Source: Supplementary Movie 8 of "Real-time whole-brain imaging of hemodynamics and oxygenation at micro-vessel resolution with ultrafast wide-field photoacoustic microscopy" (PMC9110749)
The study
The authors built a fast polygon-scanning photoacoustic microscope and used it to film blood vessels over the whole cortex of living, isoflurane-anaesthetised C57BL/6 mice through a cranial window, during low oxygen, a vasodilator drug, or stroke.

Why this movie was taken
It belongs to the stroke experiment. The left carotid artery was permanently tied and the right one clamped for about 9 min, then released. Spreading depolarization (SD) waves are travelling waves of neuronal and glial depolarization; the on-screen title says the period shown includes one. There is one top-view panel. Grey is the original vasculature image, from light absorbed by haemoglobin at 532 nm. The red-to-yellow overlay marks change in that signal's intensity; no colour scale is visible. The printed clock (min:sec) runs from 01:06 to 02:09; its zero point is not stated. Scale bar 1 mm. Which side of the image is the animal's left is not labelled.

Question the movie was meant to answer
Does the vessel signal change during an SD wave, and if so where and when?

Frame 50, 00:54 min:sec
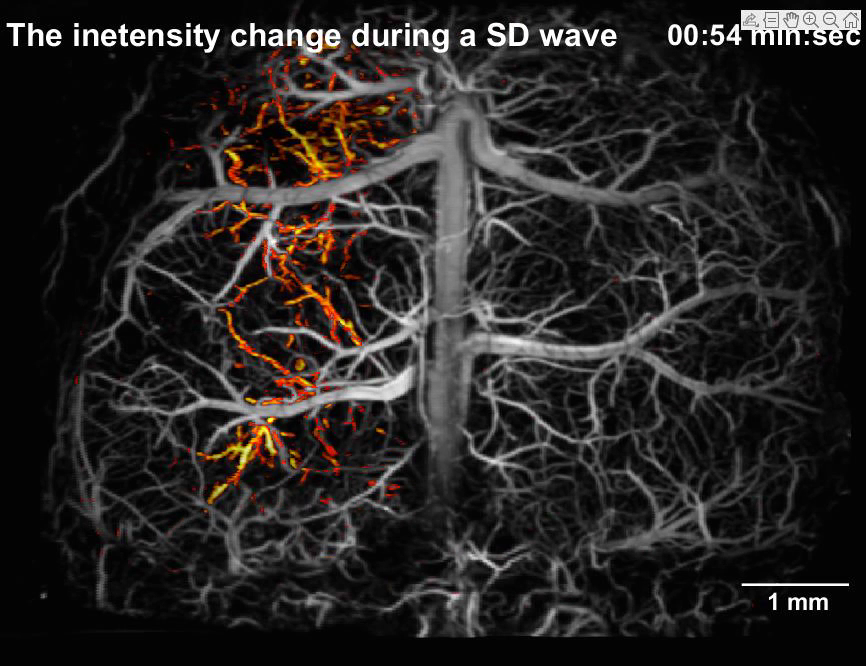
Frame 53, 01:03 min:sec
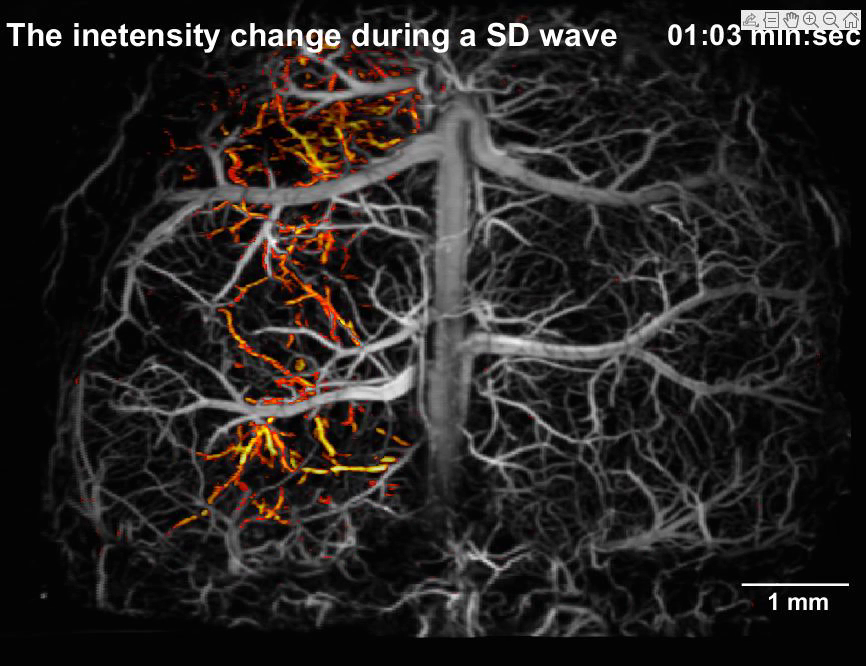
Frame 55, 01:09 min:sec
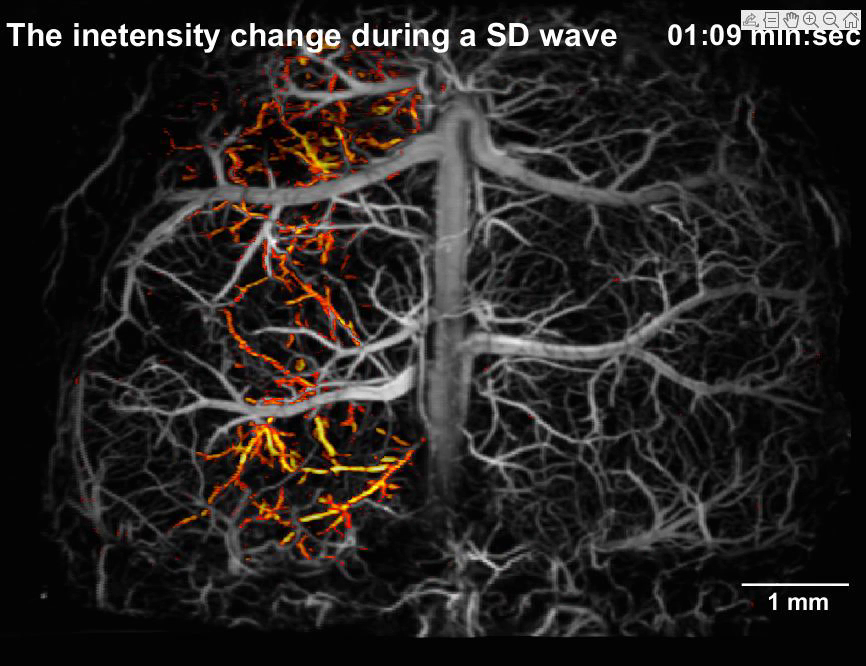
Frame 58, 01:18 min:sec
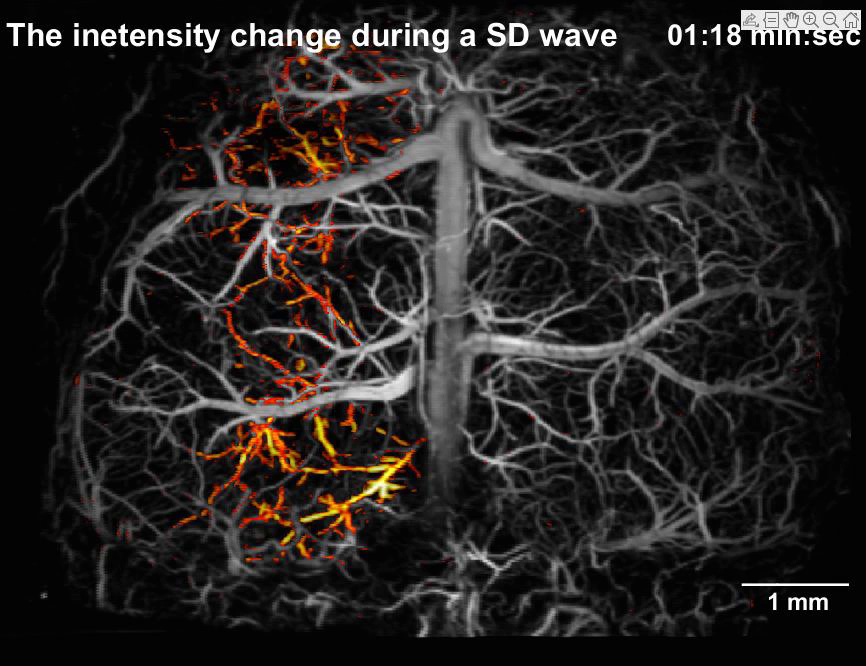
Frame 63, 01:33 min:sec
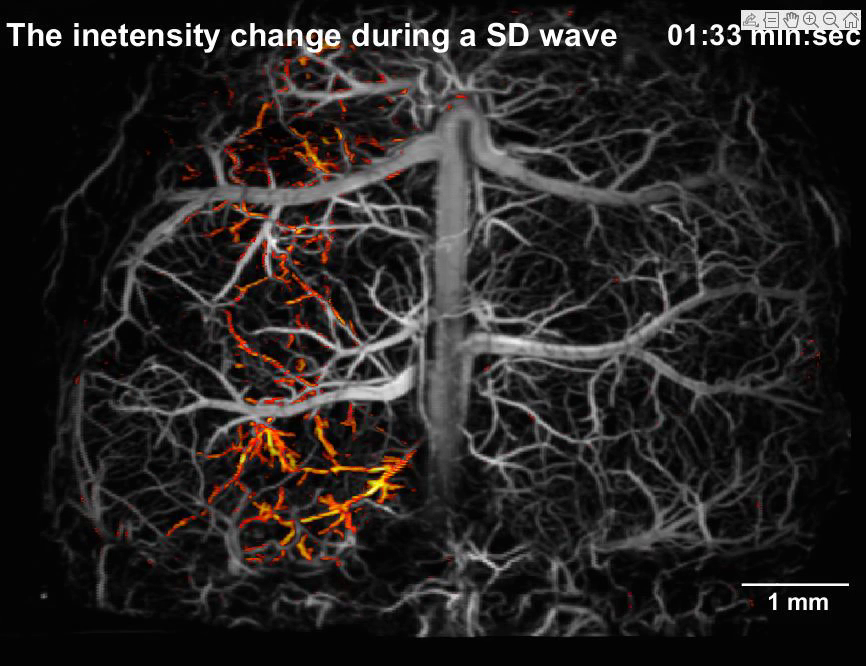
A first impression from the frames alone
A long vessel dims almost all at once and becomes the strongest responder of the movie. Between frames 54 and 55, overlay goes from a few faint marks to about 1.4 mm of vessel, then keeps intensifying at its medial half to frame 58. A millimetres-per-minute tissue front cannot cover that length along its axis in one or two frames. Conducted constriction, a front meeting the vessel broadside, upstream loss of inflow if it is a vein, or common threshold crossing could explain it. If conducted, SD would combine slow tissue spread with fast spread along vessel walls.

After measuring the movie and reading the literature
A brain artery meets the stroke wave side-on
In one mouse and one stroke-related wave, a 1.4 mm vessel at the back of the cortex dims along almost its whole length within a few seconds, most likely because it lies along the wavefront and is met side-on, so no fast signal along its wall is needed.

What cannot be tested comes first: no tissue wave was recorded, sampling is 3 s, and this is one vessel in one wave of one mouse. The timing is seen; the cause is inferred.

A spreading depolarization crosses cortex at a few millimetres per minute and can constrict vessels as it passes. The first reader saw a long rear vessel light up almost at once and reasoned that so slow a front could not do that.

The event is real. Along 1.48 mm the overlay covers about a tenth of the vessel in frame 53, a fifth in 54 and 97% in 55. The grey signal beneath falls in all eight bins over frames 53-54, before the overlay, while the right hemisphere does not change. The medial part then reaches about 0.95 of full scale, the larger of two such patches in the movie.

The inference is not needed. From the first-onset centroid, every point of the vessel is 2.71-2.81 mm away: it lies on an arc around the origin. With the vessel left out and the origin left free, the other posterior vessels give a front of 2.57 mm/min, close to the paper's 2.56, and predict arrival at frames 53.4-53.7 with a 2.2 s spread. In 81% of 150 resamples the spread is within one frame. Observed crossings run from 53.2 to 54.3.

Several measurements go against a smooth front. A plane fitted only to rear neighbours predicts the medial end 7.7 s early, whereas the lateral end leads by 1-3 s. A neighbour 0.05-0.14 mm away switched 12 s earlier. Pixels at 2.70-3.06 mm, about 8 s of travel, switch in the same frame, and two of the other short paths timed were faster than radial travel predicts. An irregular front, whole-tree constriction or lost inflow could do this. A survey of seven segments was too small to show a vessel-unit rule.

The vessel is probably an arteriole by baseline colour and near-total signal loss, but Movie 9 hue was intermediate. Movie 6 shows it dimming in three episodes, too coarsely to time; Movie 9 shares the mask.

Fig. 5d already maps this vessel in one arrival colour and Fig. 5e shows it lit, without along-vessel timing. Supplementary Figs S8-S9 could be read only as captions. An earlier paper on vascular conduction is known here only by citation. Verdict: a true observation with an ordinary explanation, about 70% likely.

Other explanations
1. Conducted constriction along the wall (about 14%). For: the local plane fit and the 12 s gap to the horizontal neighbour show timing that depends on the vessel; branches at 2.70-3.06 mm switch together. Against: the leave-out fit predicts one-frame arrival without it; the lag (2.4-3.5 s/mm) is at the sampling limit; the earlier neighbour did not pass its response on for four frames, though their connection is unknown. Decisive tests (faster imaging, tissue-wave recording, gap-junction block) cannot be run.
2. Loss of inflow or red cells through the tree (about 10%). For: branches and trunk switch together. Against: the lateral end leads slightly. No flow data.
3. Passive vein dimming (about 4%). For: intermediate hue. Against: orange at baseline beside green veins; one nearby vein fell only to 0.91-0.94 by frames 55-58.
4. Display or frame artefact alone (about 2%). For: overlay thresholding sharpens the step; rear marks flicker on odd frames; pixel change jumps at 12-frame steps, consistent with key frames. Against: grey dims first here and not in the right hemisphere.

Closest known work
PMC9110749 (source; opened): nearest. Same wave, speed and arrival map; it has no along-vessel timing.
PMC6594042 (opened, passages): CSD in mice constricts arterioles (lumen area down 61% in wild type, 85% in Aqp4-/-); penetrating arterioles in cross-section, no conduction.
PMC9714680 (opened, passages): states CSD speed as 2-6 mm/min and measures rat single penetrating vessels; cites Brennan et al. 2007, 'Distinct vascular conduction with cortical spreading depression', not found in the searches and not opened. From memory it reports surface arteriole changes travelling faster than the tissue wave: a lead only.
Left as new: only that this vessel lies along the arrival contour, and that one close neighbour differs by 12 s.

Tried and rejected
Step made only by the overlay: rejected, grey dims first. Movie 9 as independent confirmation: rejected, its mask is a subset. Hue in Movie 9 for artery or vein: inconclusive. Vessel-by-vessel switching as a general rule: not supported, survey too small. Raw grey alternating between frames: not found, lag-1 change is smaller than lag-2 in all 3 regions; but rear onsets favour odd frames (6073 to 2396), which a few large vessels could produce. Timing along the horizontal neighbour: depends on threshold (2.1 or 9.7 s/mm; 9.7 expected). Two other paths, a star leg and a short rear branch, showed less delay than radial travel predicts (5.8 against 15.8, and about 0 against 19.7 s/mm), while 'star 2' (about 16 against 19.8) was near it and a side branch straddled it (13-23 against 21.3). Movie 6 waves: too coarse for along-vessel delay.

